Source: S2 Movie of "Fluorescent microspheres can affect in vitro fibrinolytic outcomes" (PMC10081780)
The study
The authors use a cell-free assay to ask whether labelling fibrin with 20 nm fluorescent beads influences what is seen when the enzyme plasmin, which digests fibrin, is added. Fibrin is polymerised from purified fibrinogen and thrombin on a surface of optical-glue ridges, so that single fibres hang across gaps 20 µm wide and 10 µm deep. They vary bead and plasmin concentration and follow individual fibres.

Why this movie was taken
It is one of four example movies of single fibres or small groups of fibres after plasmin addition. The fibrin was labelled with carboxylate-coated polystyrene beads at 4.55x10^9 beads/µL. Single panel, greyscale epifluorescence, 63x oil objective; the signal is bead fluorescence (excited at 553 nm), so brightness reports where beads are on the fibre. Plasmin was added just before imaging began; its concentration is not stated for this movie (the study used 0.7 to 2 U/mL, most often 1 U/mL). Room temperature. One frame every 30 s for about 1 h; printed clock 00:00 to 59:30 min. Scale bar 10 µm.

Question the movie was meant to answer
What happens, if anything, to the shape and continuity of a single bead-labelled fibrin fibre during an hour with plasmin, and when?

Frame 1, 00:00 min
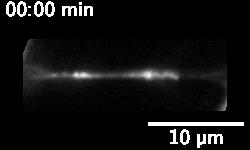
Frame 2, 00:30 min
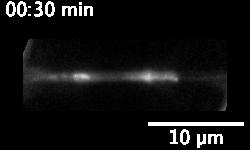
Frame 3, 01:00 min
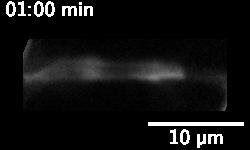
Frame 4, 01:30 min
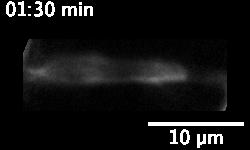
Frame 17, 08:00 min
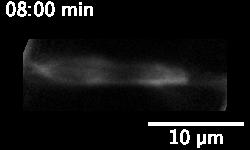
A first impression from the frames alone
Recoil is concentrated in the bead-poor section, while the bead-rich section keeps its length. Seen: when the fibre slackens, both clusters and the abrupt label end shift together by about 1 µm toward the nearer ridge. Cluster spacing stays near 6.8 µm, within about 0.2 µm. The faint section is about 5 µm long in view at the start, so it loses close to a fifth of its projected length. Known: prestrained fibrin shortens when unloaded, and a uniform fibre should shorten evenly. Inference: the bead-rich section may be stiffer or less prestrained because beads bridge protofibrils. Alternatively, the faint section may be a thinner strand that carried more strain. Either would be a mechanical effect of the label itself, separate from shielding of cleavage sites. Slip at the nearer ridge or tilt in depth could mimic it.

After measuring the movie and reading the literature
Slackening fibrin fibre shortens mostly beside its ridge
When this one fibrin fibre went slack, the dim stretch beside one ridge shortened by about 10 to 15% while the bead-rich middle changed by 0 to 4%, but a cause by the beads is untested, and the only other fibre that could be measured showed similar ridge-side shortening with much less bead contrast.

The cause cannot be tested with these files: no fibre is cut without plasmin, fibrin itself is not shown, and there is no depth information. What follows is one fibre, with one usable comparison.

A fibrin fibre hung between two ridges is under tension. If one part yields, the rest shortens, and a uniform fibre would shorten evenly. The first reader saw uneven shortening and suggested that beads stiffen the fibre.

The asymmetry is there (1 of 1 fibre), but smaller than stated. Between 00:30 and about 01:30 cluster 1 moves right by about 1.25 µm, cluster 2 by 1.0-1.1 and the label end by 0.74-0.85. The bead-rich stretch loses 2-4% in projection and 0-2% along its late arc. The faint stretch loses 14-17% to the crop edge, but that edge is not the ridge. The ridge glow moves the same way by up to 0.4 µm, and Fig 1b, read by eye to the ridge, gives about 10%. However, most ridge movement comes before the slackening, and counting from frame 2 leaves 11-15%. I therefore give 10-15%. The left section meanwhile lengthens by about 1.2 µm in view, so the primary event is probably there.

Is bead density the cause? The tail is the dimmest piece, and brightness order alone does not rule this out. But the dim stretch between the clusters hardly shortens, and the tail is also the piece that meets the right ridge, where it broadens or forks. In S4 the ridge-side piece shortens from 51 to 43-47 px while interior spacing stays at 57-59 px. Its two pieces start almost equally bright, though the middle is 10-17% brighter from frame 3, the ridge-side piece includes part of a fan, and 5 of 15 frames were set aside. S1 and S3 could not be tested.

My preferred account is ordinary: the left side lengthens or releases, prestrain pulls the rest across, and the ridge-side piece gives most. A bundled bead-rich part would fit the abrupt label end and late loop, but the two-peak test was negative. Depth tilt and ridge slip remain open; the brightness test was not decisive.

The paper presents this fibre as elongation and suggests, unmeasured, that bead-covered fibres are stiffer. PMC4340865 already reports elongation and prestrain loss in bead-labelled single fibres, and stiffness depends on diameter. What is left is a description of uneven shortening, not evidence for a bead effect.

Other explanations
1. Bead-rich part is a bundle or carries an adhered slack fragment ending at the label end, about 0.2. For: abrupt label end; a loop at cluster 1 and a faint second arm beyond cluster 2 late. Against: the two-peak test found one peak at every column tested.
2. Beads stiffen the labelled part or lower its prestrain (first reader), about 0.1. For: middle 0-4%, tail 10-15%; the tail is the dimmest piece, about 250-300 summed units against 500-600 between the clusters and 1,200-2,300 in the clusters; this order of brightness does not rule out a threshold effect. Against: S4; the dim stretch between clusters hardly shortens.
3. Tilt in depth or refocus, about 0.1. For: ridge glow changes between frames 1 and 2; left section and tail are blurred later. Against: 8 px lost from 49 by tilt alone needs about 2.8 µm of depth (inference).
4. Slip at the right ridge, about 0.1. Slip predicts unchanged tail brightness per length, contraction +11-20%; measured +4 to +20% by window and frames, while the whole-fibre sum varied by about 15%. Not decisive.
5. Image displacement alone, under 0.05. It gives up to 0.4 µm but not the differential marker movement.

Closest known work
Nearest: PMC4340865 (opened at passages). Bead-labelled single fibres on ridges; 29 ± 3% elongate under plasmin and lose prestrain, thicker ones more readily. Same: assay, label and slackening. Different: whole-fibre outcome; the passages read give no section-by-section retraction.
PMC10081780 (source, opened): same fibre, elongation, prestrain, bead-stiffening idea; no local strain.
PMC5467299 (opened at passages): review of tension loss and elongation during lysis.
PMC4816776 (opened at passages): modulus falls steeply with diameter, so thickness changes could make strain uneven without beads; not a lysis study.
PMC5654258: search abstract only, not opened.
Rimi and Helms 2022 and Cone 2020 (source refs 15 and 14) did not appear in my searches and were not opened.
Left as new: only the description of uneven shortening along one fibre, with similar behaviour in one other.

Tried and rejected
Tail brightness per length, to separate contraction from slip: direction fits contraction but varies with window and whole-fibre brightness. Cumulative-fluorescence mapping of material points: failed, total signal rises about 15% when the fibre moves. Transverse two-peak test for a doubled strand: negative. S1 and S3 straightened profiles: overlay lines, anchor changes and ambiguous bumps. In S4 the second-cluster picker jumped to another peak (x=145, spacing 71-73 px) in 5 of 15 frames, which were set aside. My first ridge correction (-10% only) was widened to 10-15%, because most ridge movement precedes the slackening.

